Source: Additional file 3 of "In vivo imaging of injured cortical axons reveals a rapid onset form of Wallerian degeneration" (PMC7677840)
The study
The authors use a focused two-photon laser to cut single, identified axons in the somatosensory cortex of living, anaesthetised adult mice, and image the same axons repeatedly through a cranial window to study what happens to the cut-off part.

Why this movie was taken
It follows one axon segment on the far (distal) side of a laser cut, separated from its cell body. Grey-scale signal is GFP in the axon. The caption does not name the mouse line; it is most likely Thy1-L15, in which GFP is targeted to the membrane of mainly excitatory neurons, with no other treatment, but this is not certain. Single panel. The first frame is labelled "Prelesion"; an arrow labelled "lesion" at the left marks the cut in later frames. Time after the lesion is printed on the frames (last stamp 3h31'). Imaging intervals for this movie and scale are not stated; many video frames are repeats, so use the printed clock, not the frame count.

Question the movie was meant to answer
Does the cut-off axon segment change after the laser lesion and, if so, when, where along its length, and how?

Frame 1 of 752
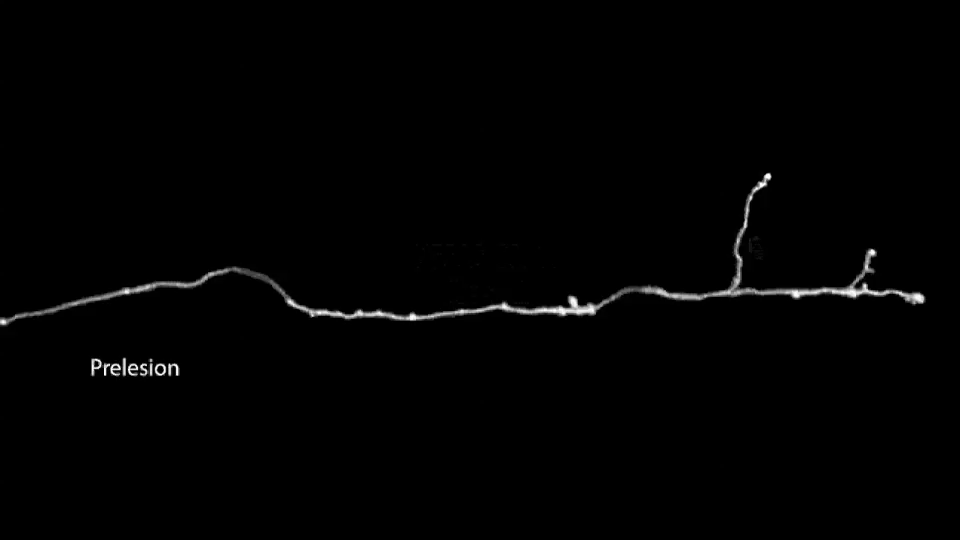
This is a single cortical axon, probably from an excitatory neuron, still connected to its cell body before the laser cut. It is one unbroken process of fairly even calibre, with small swellings along the shaft that are probably en passant boutons, where it would release glutamate onto neighbouring dendrites. Short stubs on the shaft look like terminaux boutons. Towards its far end it gives off two side branches, each ending in a bright swelling; the close-up shows the shorter one carrying a small spur of its own. GFP, probably membrane-targeted, shows the axon's shape and continuity but not its microtubules, transport or synaptic activity.

An axon makes little of its own protein, so motors must carry supplies along microtubules from the soma. In other axons, one such supply is the short-lived enzyme NMNAT2; its loss after a cut lets SARM1 destroy NAD, and after a delay of hours or more the axon fragments (Wallerian degeneration). Calcium entering at a wound can also cause quicker, local damage. The cut will test whether, when and where this segment fails.

For now it looks healthy, with no gaps or chains of beads, so these boutons and branches are the baseline for judging later change.

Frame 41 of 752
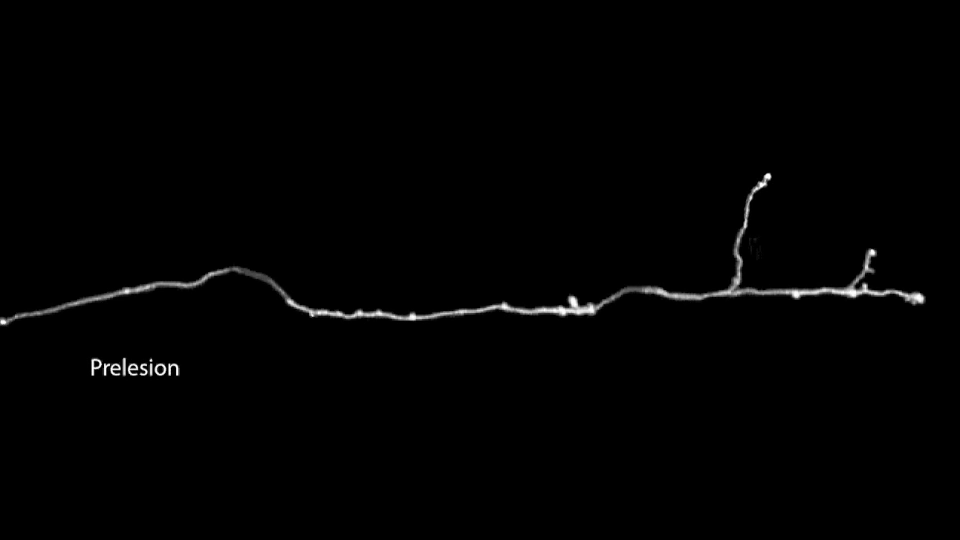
The axon is still intact and joined to its cell body, and it did not visibly change: the shaft, both side branches and every bouton-like swelling keep the same shape and place. The label still reads "Prelesion" and these frames are probably one image held on screen, so they add no independent evidence that the axon is stable over time. In other studies of adult mouse cortex, only a minority of boutons come and go over days, and whether terminaux boutons are less stable than en passant ones seems to depend on the axon: in motor axons reaching somatosensory cortex the two survived about equally (PMC6966497). If this axon behaves the same way, a break in the shaft or a loss of many swellings soon after the cut would stand out from normal remodelling, whereas the loss of a single short stub would be weaker evidence of damage.

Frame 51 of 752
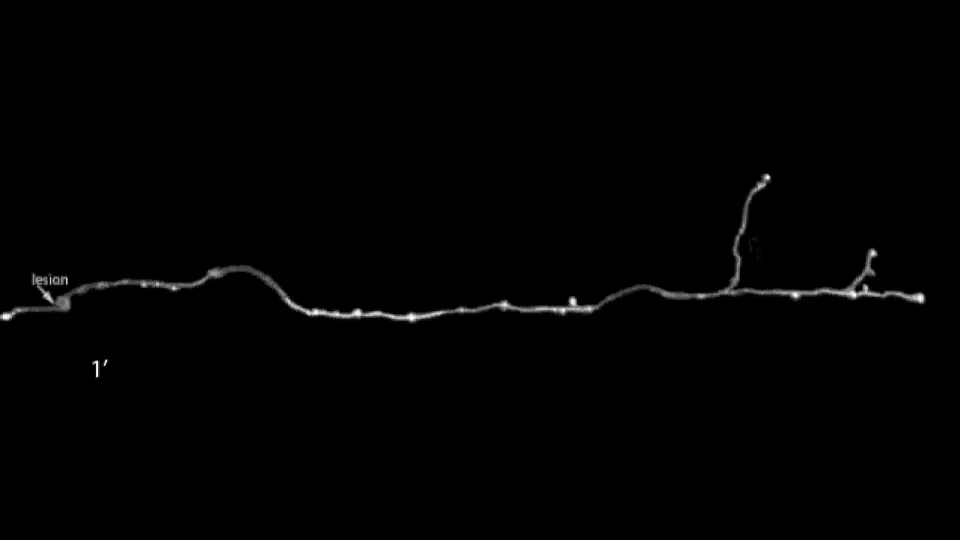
The laser has just injured the axon, and one minute later the visible response is mostly local. At the lesion sits a dim, rounded knot with a sharp kink in the shaft. Just beyond it, the once smooth shaft is bent, dimmer in places and uneven, with small thickenings and a broader one where the first hump begins. The displacement probably comes from the laser pulse pushing on the tissue, while the thickenings could be early swelling as calcium and water enter through torn membrane and loosen the cytoskeleton. The knot could be swollen, injured axon, but it could equally be the laser's own scar: similar cuts in mouse cortex leave a round autofluorescent mark (PMC12613038).

No clear gap is visible: a thin process still meets the knot from the soma side, so this frame alone does not prove a complete cut.

Farther out, the shaft, both branches and most bouton-like swellings persist. The distal axon is not yet fragmenting, as expected if its local stores still sustain it, though GFP cannot show whether transport or calcium has already changed.

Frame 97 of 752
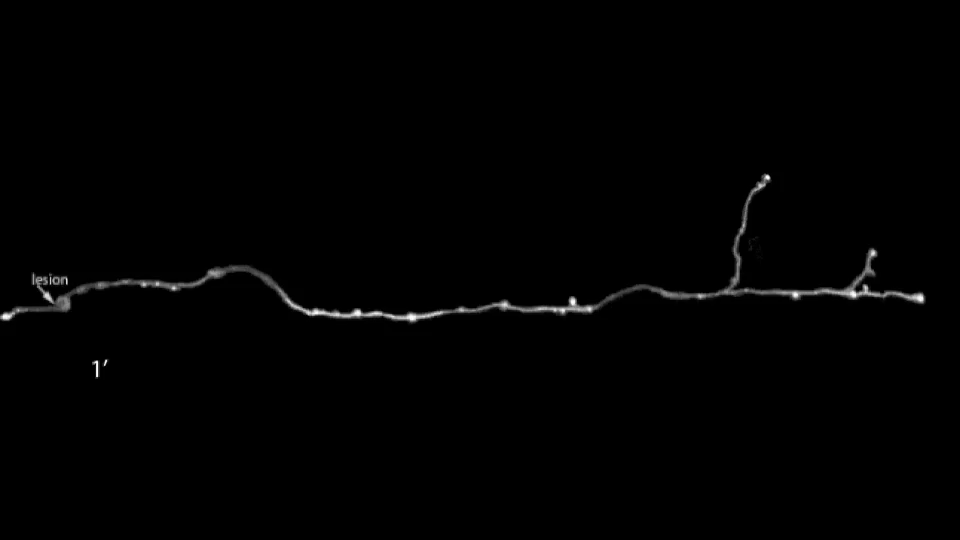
The injured axon shows no visible change here: the printed clock still reads 1′, and the shaft, the knot at the lesion, both branches and the bouton-like swellings keep their form. These frames are probably one held image, so they say nothing about whether the torn membrane is resealing or the early damage is spreading.

Close up, the stretch leading into the first hump remains continuous. It carries three compact spots that stand out more sharply than any there before the cut, so they may be the first injury beads and not only en passant boutons. A broader, more diffuse swelling sits where the hump begins. That swelling could be local build-up of water or stalled cargo after the injury, or simply a large varicosity; whether it grows, shrinks or pinches off at later times would help to separate these. So far the distal segment has no beads separated by gaps, which would mark fragmentation.

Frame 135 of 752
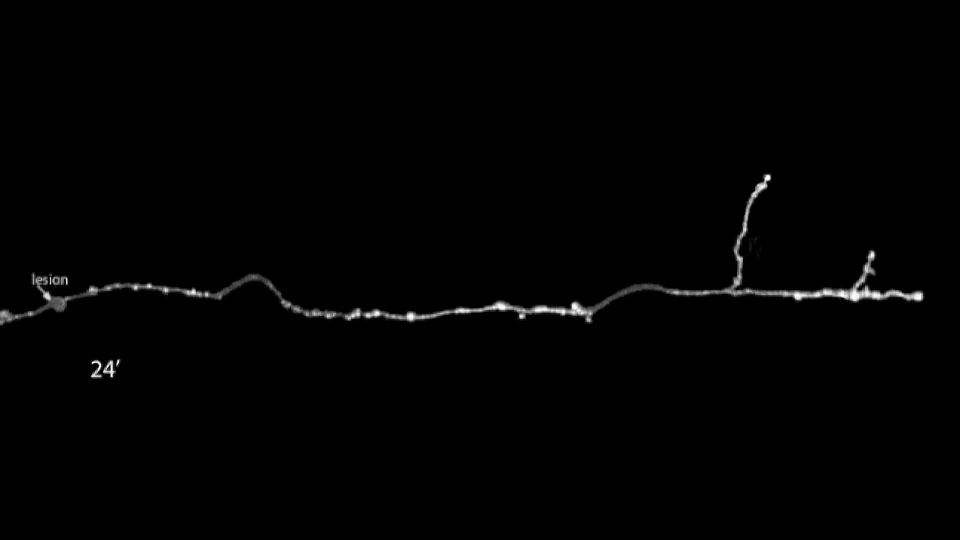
The cut-off segment is now reshaping well beyond the lesion: between 1 and 24 minutes its shaft has become beaded, though not visibly fragmented. Small swellings joined by thin bridges now run from the wound to the first hump and, most clearly, along the stretch just past it; the hump itself stays smooth. Swellings have also thickened around the base of the short branch, and two short stubs have newly pushed out from the shaft near the second hump, so the change is patchy rather than confined to the wound. With no image between these times, its direction of spread is unknown.

Calcium entry and local loss of microtubule or spectrin support could gather membrane and water into beads; stalled cargo may add to them. Brighter imaging could exaggerate this, but not easily create the new spacing or the stubs.

The broad swelling at the foot of the first hump has given way to compact spots, so it was probably transient. The sharp kink at the knot has eased, and the first hump has become lower and narrower, which fits tissue and axon settling after mechanical displacement by the laser. Both branches persist, and no clear gap is visible, so degeneration is not yet established.

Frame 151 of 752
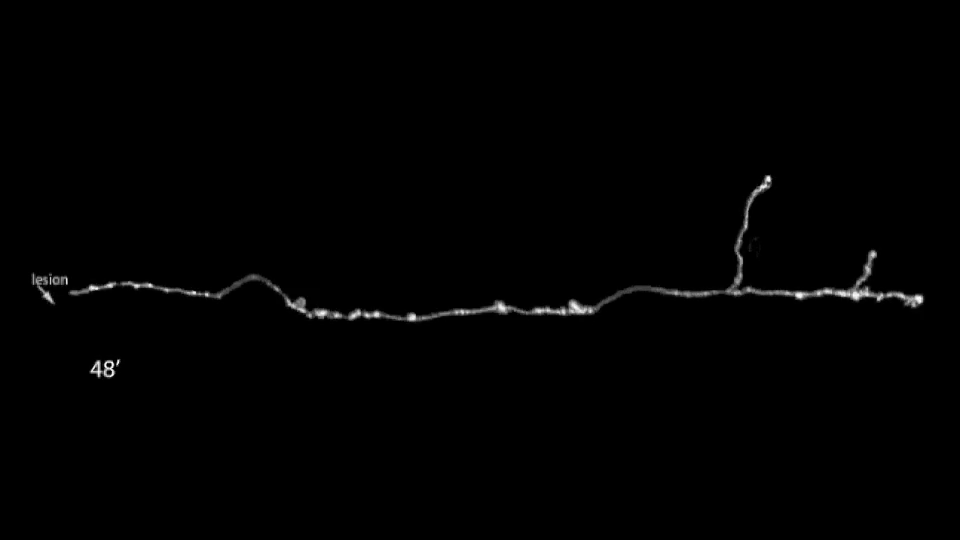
The axon is now visibly severed. Between 24 and 48 minutes the knot at the lesion disappeared, and the distal segment ends in a blunt, dim stump a short way beyond it. If the knot was injured axon, it broke down or was pulled in as the cut end sealed; if it was an autofluorescent laser mark, its loss says nothing about membrane. The process on the soma side is also gone. In laser-cut axons of aged mouse cortex both stumps draw back within about 20 minutes (PMC12613038), but the background here looks digitally cleared, so that part may have been edited out.

Farther out, the segment keeps remodelling without fragmenting. A new, dim, rounded swelling bulges from the shaft just past the first hump, probably water or stalled cargo gathering where the cytoskeleton has weakened. The two short stubs that had appeared near the second hump by 24 minutes are gone again, so they were probably short-lived outpouchings and not lost boutons. The spur on the short branch is no longer visible, perhaps because imaging is dimmer. The far tip is an irregular cluster again, as it was before the cut, so its compact look in between is weak evidence of injury. The shaft and both branches remain continuous.

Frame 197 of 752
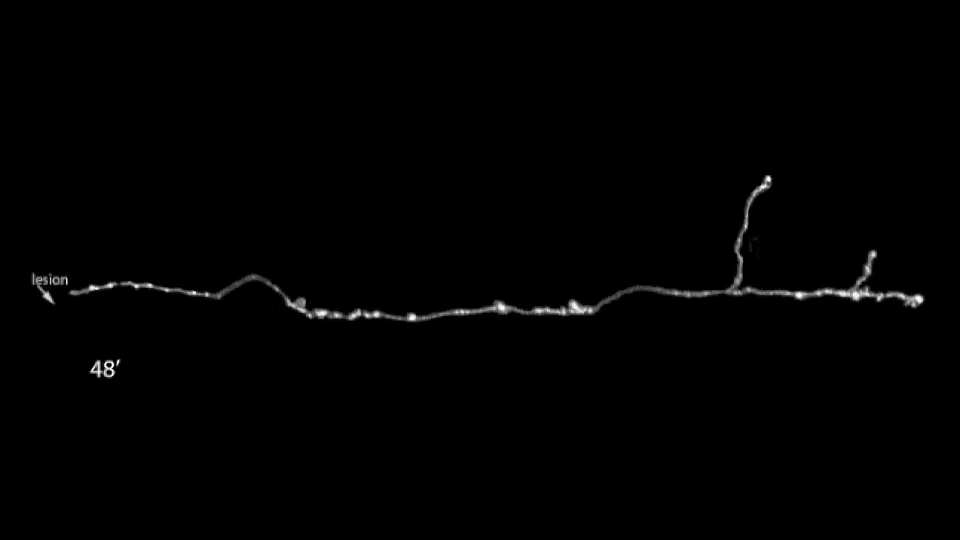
The cut-off axon shows no further change here: the clock still reads 48′, and the stump, the beaded shaft, both branches and the rounded swelling keep their form. These frames are probably one held image, so they do not show that degeneration has paused or that the stump has sealed stably.

Close up, the new swelling sits on one side of the shaft, smooth-edged and dimmer than the compact beads beside it. This favours a bleb, where membrane has probably come loose from its spectrin-actin support and filled with fluid, over a bouton packed with vesicle membrane, although a swollen terminaux bouton remains possible. The shaft over the first hump stays smooth and continuous while the stretch just beyond it is beaded. Weakening therefore seems to be local, rather than simply greatest nearest the cut. Whether the bleb shrinks, grows or detaches at the next time point will help show if this damage is reversible.

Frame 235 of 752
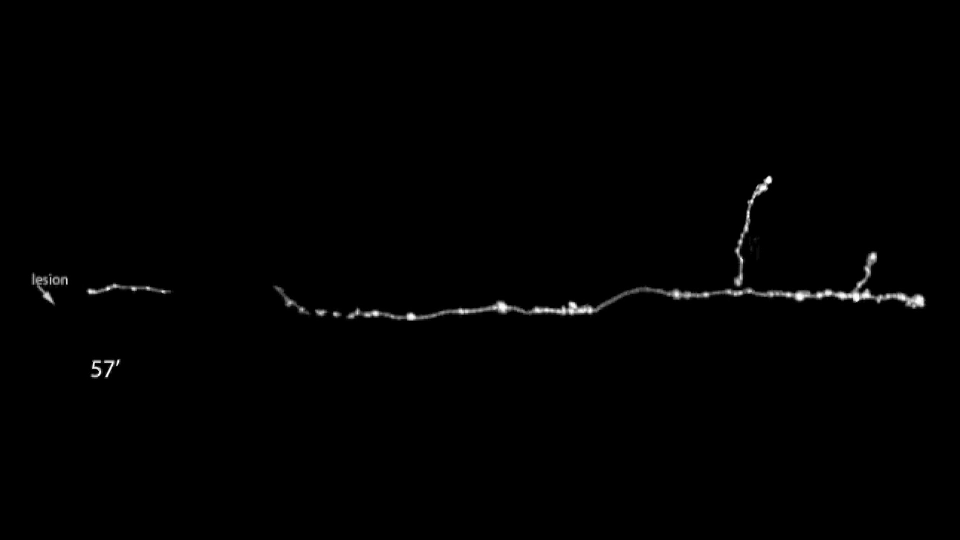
The cut-off segment has begun to fragment: between 48 and 57 minutes it broke at several separate places. The whole shaft over the first hump is gone, isolating a short piece near the lesion whose stump has also drawn back slightly. Just beyond, the beaded stretch has split between its swellings into islands, probably where thin bridges gave way. The bleb has vanished too, so that damage was not simply reversed there.

The smooth hump I took as less weakened was lost first, so beading did not predict every break. Nine minutes seems short for glia to clear it; its membrane more likely retracted into neighbouring pieces or became too dim to detect.

Farther out, the long branch is more beaded and seems detached at its base, while swellings have grown along the nearby shaft, which remains continuous. Patchy breakage near a wound within hours is typical of acute, calpain-driven degeneration in optic nerve (PMC5109185). Yet laser-cut axons in aged mouse cortex showed no such acute phase and began Wallerian fragmentation within 1 to 3 hours (PMC12613038), so early timing alone does not exclude an NMNAT2-SARM1 route; neither is measured.

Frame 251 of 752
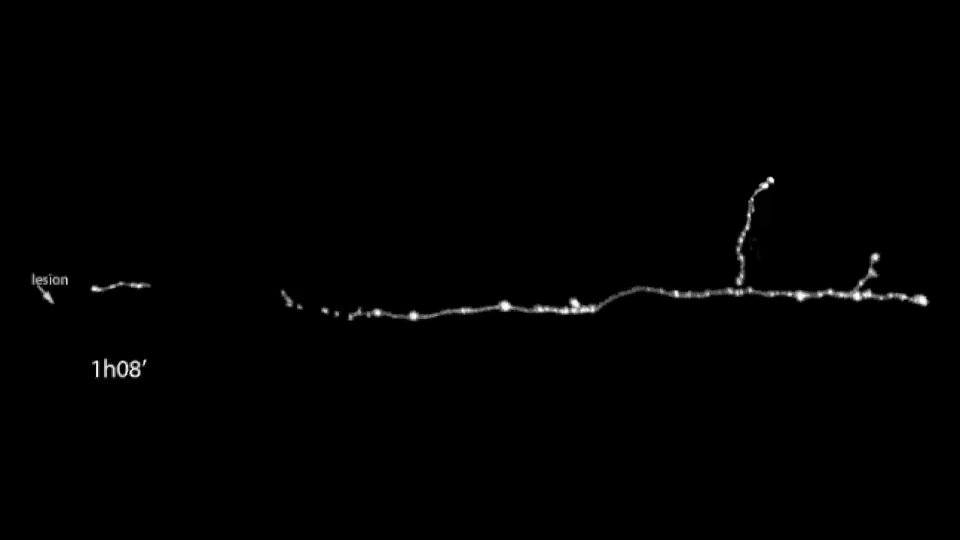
The cut-off axon keeps losing length at its broken ends. Over 11 minutes the isolated piece near the lesion shortened by roughly a third, almost entirely from its far end, while its wound-side end kept its form. What remains at the new far end is slightly brighter, but the gain is small compared with the signal lost from the vanished end. A little membrane may therefore have been drawn back as the cytoskeleton came apart, but most was probably shed, dispersed or became too dim to see.

Across the gap, the axon is still fragmenting: the piece that ran down from the first hump has broken up. There are now four small islands where there were three larger ones, with only about half to two thirds of their former total length and wider spaces between them. Breakage here is therefore progressive.

Farther out, the shaft remains continuous, with several rounder swellings, and the long branch is more finely beaded. The far tip is compact again, and a spur is visible on the short branch, so their earlier changes were probably reversible or imaging-related, not steps in degeneration.

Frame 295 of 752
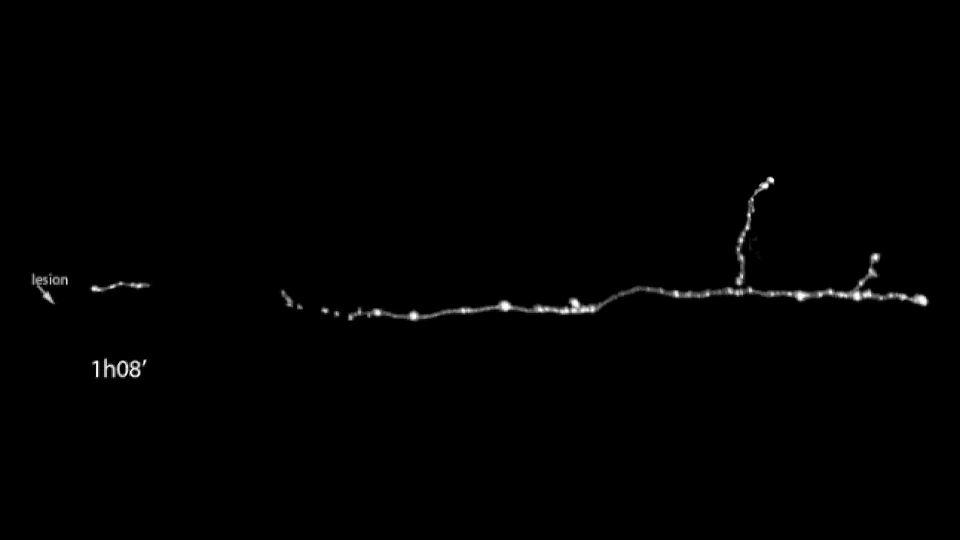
The severed axon shows no further change here: the clock still reads 1h08′, and the short piece near the lesion, the islands beyond the gap, the outer shaft and both branches all keep their form. These frames are probably one held image, so they do not show that breakage has paused.

Close up, the isolated piece is still continuous, with a compact bright swelling at its wound-side end, smaller ones along its length and a brighter cluster just short of its far end, which tapers. The swelling at the wound side fits a cut end that has sealed and rounded up, whereas the taper fits an end from which membrane is still being drawn in, though GFP shows neither sealing nor tension. If so, this remnant should next shorten from its far end or split at the dim stretches between swellings. Simultaneous loss of the whole piece would instead suggest general collapse.

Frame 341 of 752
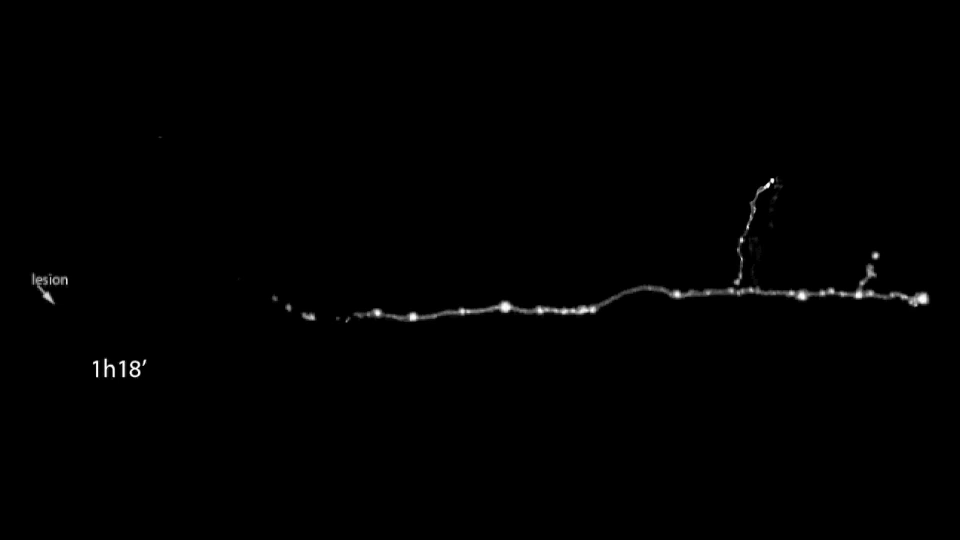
The cut-off axon has now lost its isolated piece near the lesion: within 10 minutes it went from a continuous fragment to nothing visible. Its loss along the whole length favours general collapse over the end-shortening or splitting I expected, though quick intermediate steps could have been missed. With a wide gap separating it from the rest, retraction into a neighbour is unlikely. Its membrane more probably broke into vesicles too dim to see, or was engulfed by microglia; neither is shown, and background editing could hide faint remains.

Beyond the gap, the islands have been rearranged and not simply cleared. Three are distinct and two very faint, and the largest sits where there was an empty space before, while their summed signal is only slightly lower. Small fragments may have moved and merged, or come in and out of view. The edge of the continuous shaft has barely moved, so loss is still concentrated toward the wound.

Farther out, the side swelling near the second hump has gone, the long branch is thinner, and the short branch's end swelling now looks separate. These branch changes could be early breakage, but a faint displaced copy beside the long branch shows an image artefact there, so thinness and fine gaps are uncertain.

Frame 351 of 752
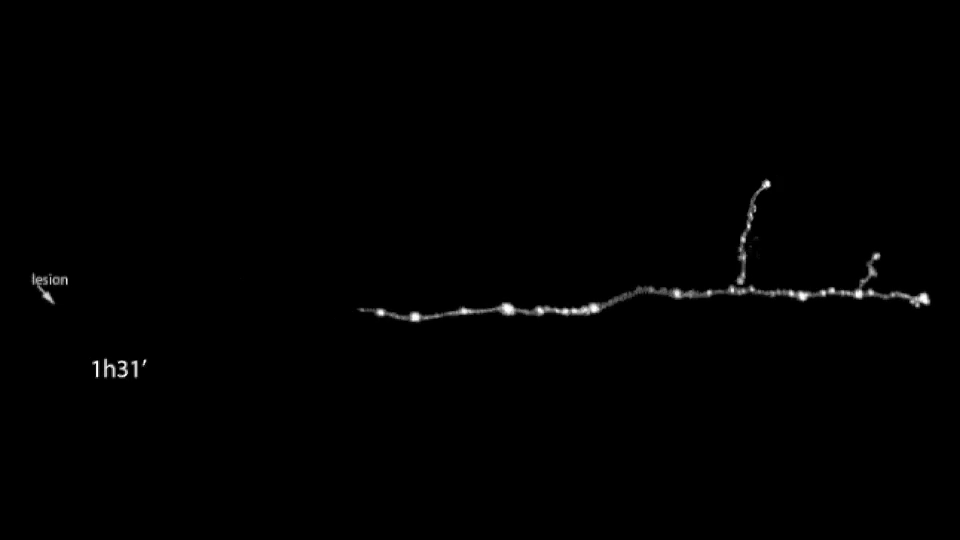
The cut-off axon has now lost all its islands beyond the gap: within 13 minutes every detached fragment disappeared, leaving one surviving stretch from near its first large bouton-like swelling to the far tip. As with the isolated piece near the lesion, pieces that break away seem to disappear within tens of minutes. They probably break into vesicles too small to see or are taken up by microglia, though background editing could hide faint remains.

The surviving stretch did not shorten measurably: its tapered end keeps the same distance from that swelling. Its membrane may have resealed there, or its cytoskeleton may still be sound enough to resist breakage. Loss here therefore comes from clearing what had already separated, not from steady retraction of this end.

Farther out, the shaft over the second hump looks thicker and grainier, perhaps early swelling. The branches show no breakage: the short branch's end swelling again looks connected, and the long branch has regained its thickness, is joined to the shaft at its base once more and ends in a round bulb. Its thinning and both apparent separations were therefore probably imaging effects.

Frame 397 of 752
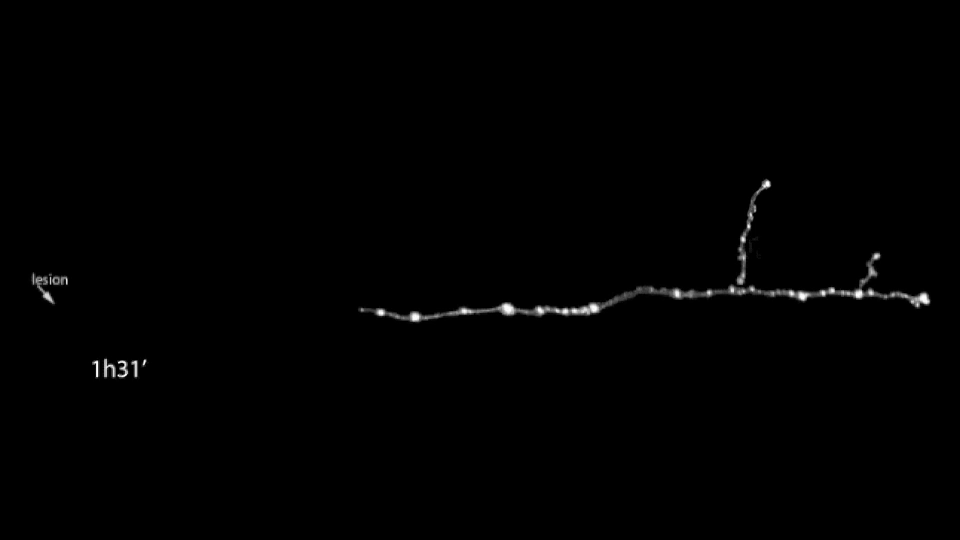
The surviving stretch of cut-off axon shows no further change: the clock still reads 1h31′, and its tapered end, bouton-like swellings, far tip and both branches keep their form. These frames are probably one held image, so they do not show that the remaining axon has stabilised.

Close up, a row of closely spaced swellings ends in a large, bright one at the foot of the second hump. Beyond it the shaft is dimmer, broad and fairly even, with no gap. The graininess I noted there has smoothed out without the clock advancing, so it was an imaging effect and not a sign of early swelling. The breadth could still mean mild swelling, with membrane GFP spread thinly around a wider shaft, but it may also be blur. An even outline does not guarantee safety, since the smooth shaft over the first hump was among the first parts lost. A break here at a later time would suggest that such bouton-poor stretches are vulnerable.

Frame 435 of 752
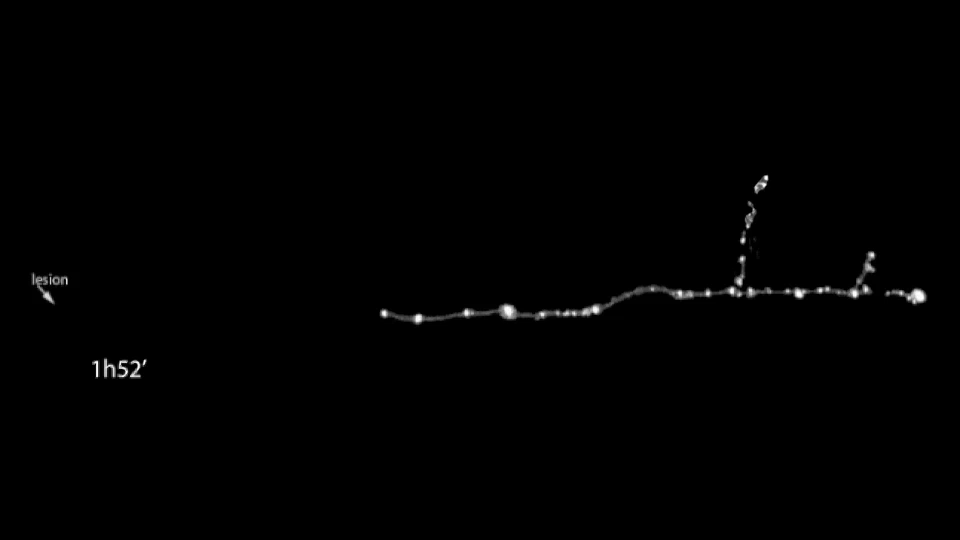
The cut-off axon is now breaking in its far part too, so fragmentation is not simply advancing outward from the wound. Between 1h31′ and 1h52′ the long branch split into several islands while shaft nearer the wound held. Its earlier fine beading probably marked weak points, with cytoskeletal support failing at the thin bridges. Some islands look hollow, as membrane GFP outlining a swollen vesicle might, though motion ghosting could mimic this. Just beyond the short branch the shaft also shows a narrow gap, but a bridge too thin and dim to detect could still cross it, so that break is uncertain.

The far tip is a larger, rounder bulb and the largest bouton-like swelling has grown too, although the axon as a whole gives less signal. Water entry or membrane drawn in from failing shaft could do this. The tip was as large at 57 minutes, so its growth is the weaker evidence.

At the wound-side end, the taper has gone and the axon now stops at its first compact swelling, so that end was not stable as it had seemed. The smooth second hump held, which weakens the idea that bouton-poor stretches are especially vulnerable. The short branch persists too, so neighbouring parts of one axon fail at different times.

